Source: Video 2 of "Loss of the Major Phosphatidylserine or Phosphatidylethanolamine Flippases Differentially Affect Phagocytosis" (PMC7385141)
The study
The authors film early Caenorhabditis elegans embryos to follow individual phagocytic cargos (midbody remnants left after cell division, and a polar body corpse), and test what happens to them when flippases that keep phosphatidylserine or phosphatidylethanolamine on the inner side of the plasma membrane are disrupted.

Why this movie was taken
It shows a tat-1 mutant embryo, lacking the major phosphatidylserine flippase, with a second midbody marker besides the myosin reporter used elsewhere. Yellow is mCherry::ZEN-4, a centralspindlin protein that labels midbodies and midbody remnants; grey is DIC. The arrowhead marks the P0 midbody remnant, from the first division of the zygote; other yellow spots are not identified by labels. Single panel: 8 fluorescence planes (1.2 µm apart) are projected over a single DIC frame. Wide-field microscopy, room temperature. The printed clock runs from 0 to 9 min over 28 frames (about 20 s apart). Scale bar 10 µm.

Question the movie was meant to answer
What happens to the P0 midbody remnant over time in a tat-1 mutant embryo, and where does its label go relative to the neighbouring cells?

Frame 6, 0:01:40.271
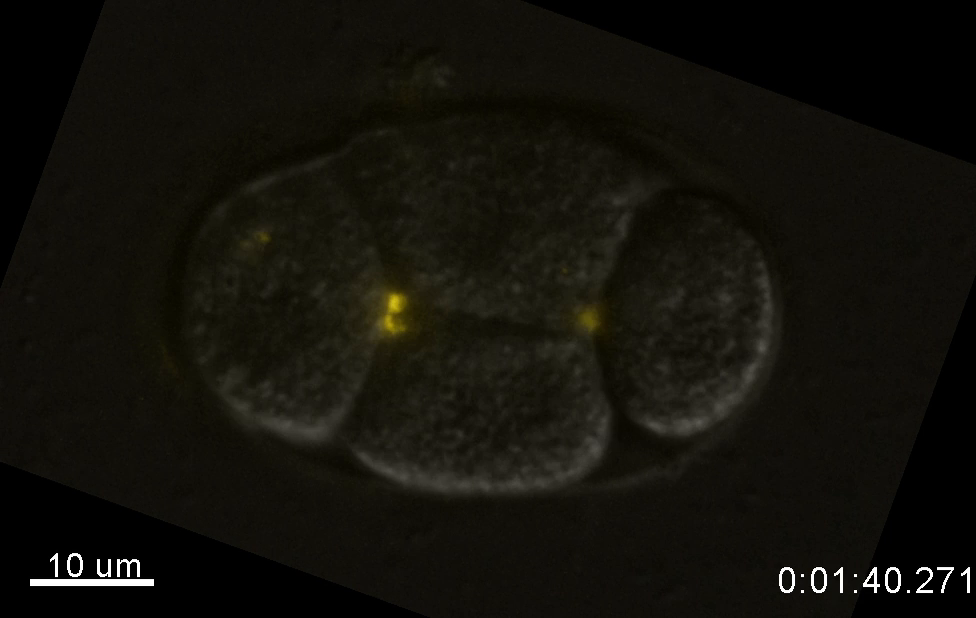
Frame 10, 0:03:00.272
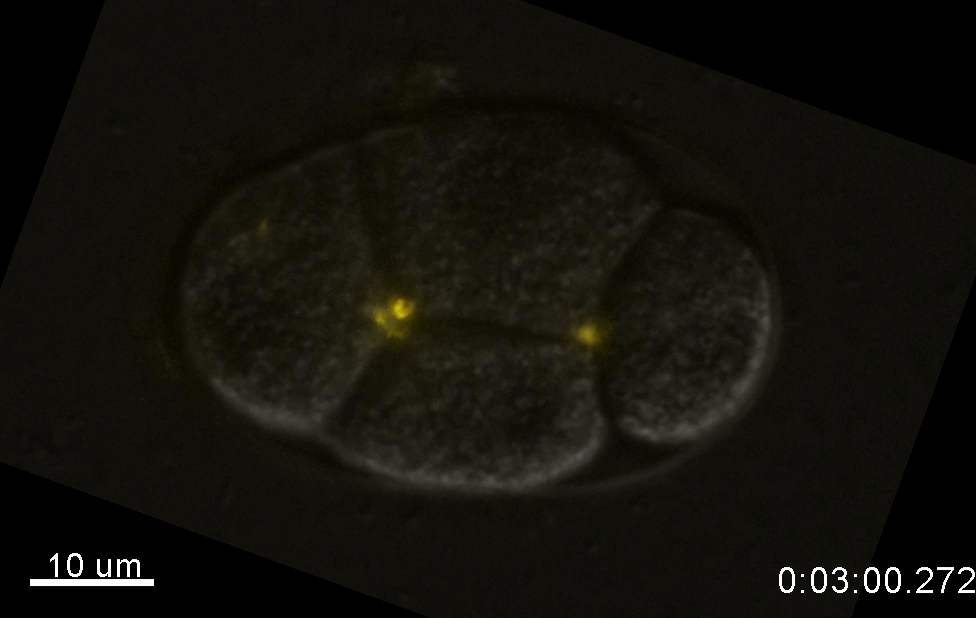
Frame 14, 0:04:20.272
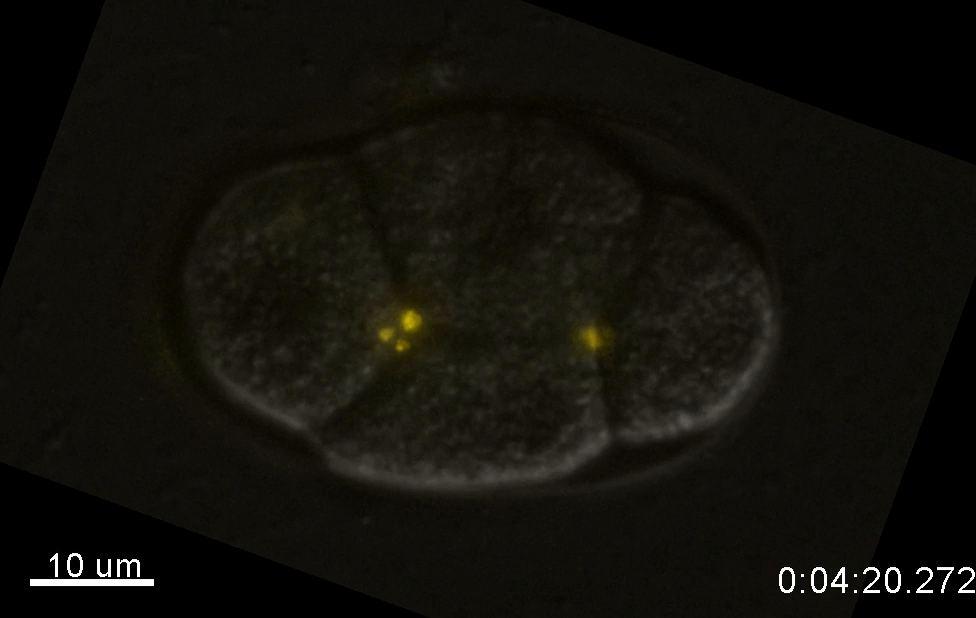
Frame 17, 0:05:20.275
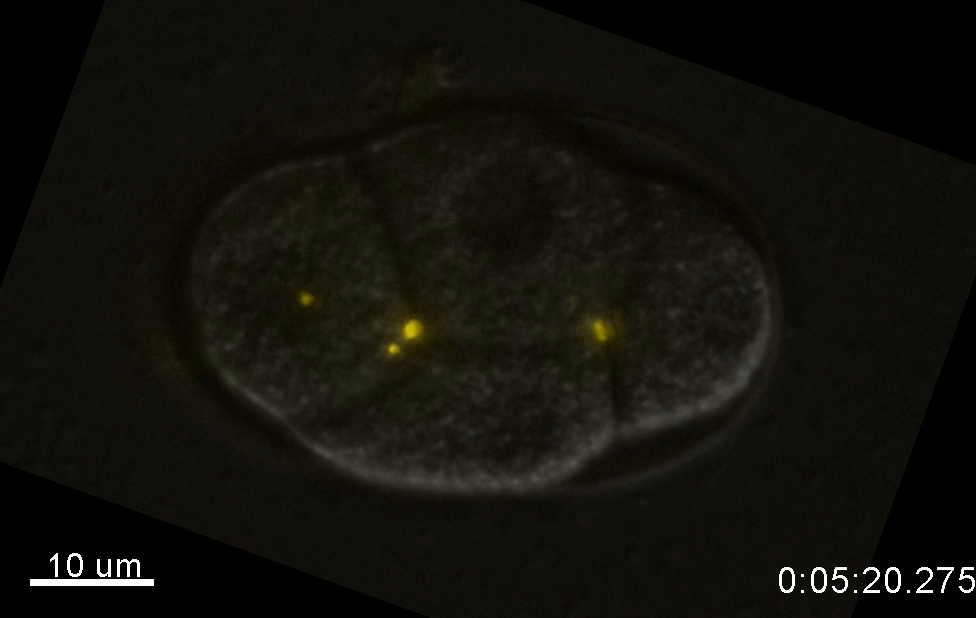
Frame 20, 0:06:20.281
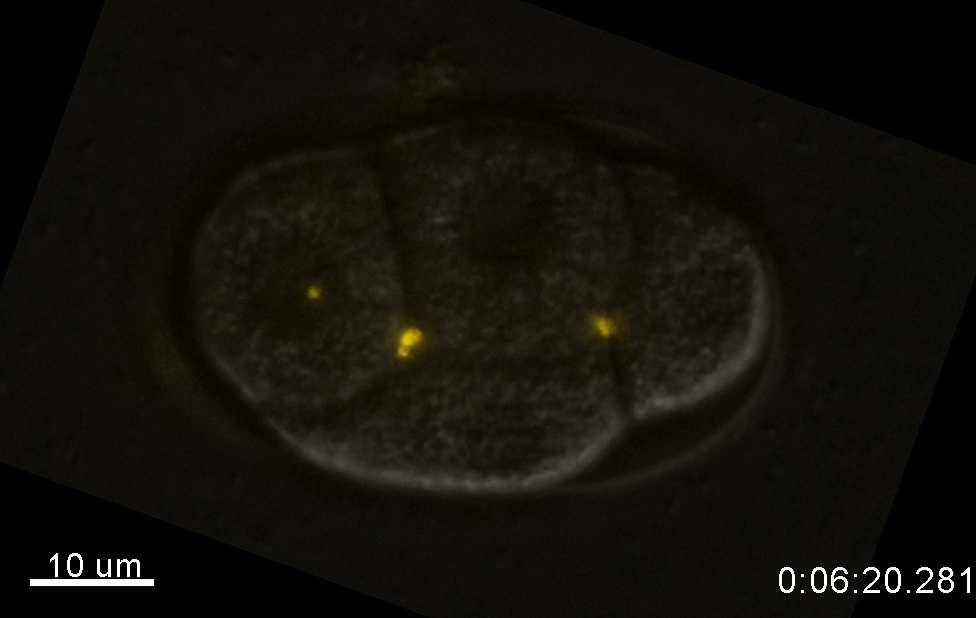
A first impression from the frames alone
The fragments draw together just before one leaves fast, which does not suit a snapped elastic tether. Seen: the two fragments are about 2 µm apart from frame 12, slightly closer by frame 14, and within the next 20 s the ABa-side one has gone about 5 µm into ABa, followed by about 2.5 µm more. Inference: if tension between them were building to a snap, the gap should widen first, and recoil should be of the order of the stretched length, not several times it. The order suggests that scission came first, then a pause, then capture by a motor such as dynein. A pull anchored deep in ABa remains possible. A separate split and transport switch would be of interest beyond the reported splitting.

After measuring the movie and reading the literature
Engulfed midbody piece pauses, then darts inward
In one worm embryo, two pieces of leftover division material sit about 2 µm apart for a minute before one moves 7.7 µm into a neighbouring cell within 40 seconds; a second embryo shows a similar inward run, but with no pause and with the pieces moving apart first, so the reported drawing together is not a general sign of departure.

What is not tested comes first: no movie carries a microtubule, dynein or membrane marker, none is faster than 20 s in the two embryos that show the event, and Video 2 does not display its actin reporter. Cause is inferred throughout, from two tat-1 embryos.

The first reader saw two pieces of the P0 remnant draw together before one left fast, and argued for scission, a pause, then capture by a motor. The motion is there. The pieces lie 1.9-2.05 µm apart in frames 11-13 and 1.54 µm apart at frame 14. The ABa piece then moves 5.1 and 2.6 µm in successive intervals on one heading and stays in the ABa interior. The EMS piece moves only 0.06 µm at that moment. Matching fitted signal before and after favours one particle, although box sums do not balance exactly.

The drawing together carries little weight. It is one 0.39 µm step; 3 of 9 later changes in the resident piece's spacing are larger. Opposed cell movements may contribute. In Video 1 the gap instead widens 2.0, 4.2, 6.0 µm before the run. Drawing together and pausing are each seen in 1 of 2 events; the inward run in 2 of 2.

Scission before the pause is not shown either. There is excess signal between the pieces at frame 13 and weakly at frame 11, but not at 12 or 14. A tether stretching for seconds would be missed.

Against a snap in Video 2 are the long travel and the still EMS piece. For one are the slowing run and Video 1, where a widening gap, a trailing bead, travel comparable to the gap and outward movement of the EMS piece meet the reader's own recoil criteria.

Video 1 adds actin. LifeAct is strong as the pieces part and has collapsed by frame 23. Label near the ABa nucleus, 7.7 µm on, is clear by frame 26 and doubtful at frame 24, so the run took at most 60 s and began at or after actin loss in that one embryo. The tat-5 movie shows no uptake and no run, a weak control.

The most likely account is ordinary: actin-cup uptake, loss of actin, then motor transport. The source reports pieces, actin timing and stills of inward movement, including in a control. Dynactin-dependent inward movement of endosomes in the C. elegans zygote and phagosome transport to the nucleus in macrophages are known. What is left is the timing of one run and its comparison with a second. Fast imaging with these markers and acute dynein loss would decide.

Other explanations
1) Snapped elastic tether, about 15%. Against: in Video 2 the travel is 7.7 µm versus a 1.5-2 µm gap, the EMS piece does not recoil (0.06 µm), and no thread is seen at f15. For: slowing run; a stretch lasting seconds would be missed at 20 s; excess signal midway between the pieces at f13 (+14.9, 98th percentile) and weaker at f11 (+7.9, 91st), not at f12 or f14; in Video 1 the gap widens to 6.0 µm first, a second bead trails the ABa piece, travel (7.7 µm) is of the order of the gap, and the EMS piece moves about 1.3 µm away in the next frame. By the reader's own criteria Video 1 fits a tether.
2) Actin pushing, about 10%. For: actin lies between the parting pieces in Video 1 and behind the remnant in control ABa, Fig. S2A. Against: LifeAct is gone before the long run in Video 1; unseen in Video 2.
3) Pull anchored deep in ABa while still tethered, about 5%; not separable from a motor here.
4) Different particle, drift or flow, about 5%. An ABa speck fades by about f12 and could be confused with the f15 spot; it was last seen about 7.6 µm from it, and the junction piece vanishes exactly at f15.

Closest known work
Nearest, PMC7385141 (source, opened): piecemeal uptake and actin timing, with stills of pieces moving inward; left over: distances and timing of one run in Video 2, and the comparison with Video 1. PMC5087666 Fazeli 2016 (opened, passages): P0 midbody released by cuts on both sides, actin cup, internalised 7±4 min after the four-cell stage; no inward-run kinetics in passages read. PMC5552355 (opened, passages): early endosomes move from periphery to centrosomes in the C. elegans one-cell embryo, 16.3±3.5 tracks/min, 0.8 after dynactin depletion; smaller cargo, motor tested. PMC5719076 (opened, passages): macrophage phagosomes move to the nucleus with pauses and reversals, dynein and actin both contributing, about 2 µm/min, slower than here. PMC4752818 (abstract only): dynein clusters on phagosomes for rapid inward transport. In ten searches no paper tracking midbody-piece phagosomes was found.

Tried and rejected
Whole-embryo drift and frame duplication; particle swap made unlikely, not excluded. Gap closing as a departure signal: within wander (3 of 9 comparator steps larger) and opposite in Video 1. First bridge test used wrong indices, its f11-14 gap values are discarded; rerun in a check found excess signal at f13, weaker at f11, none at f12 or f14. My earlier statement that the Video 1 label is near the nucleus in the very next frame is withdrawn: f24 is near noise, f26 is clear. A faint ABa speck at f11-14 is unidentified. Recoil versus steady run cannot be told from two intervals.

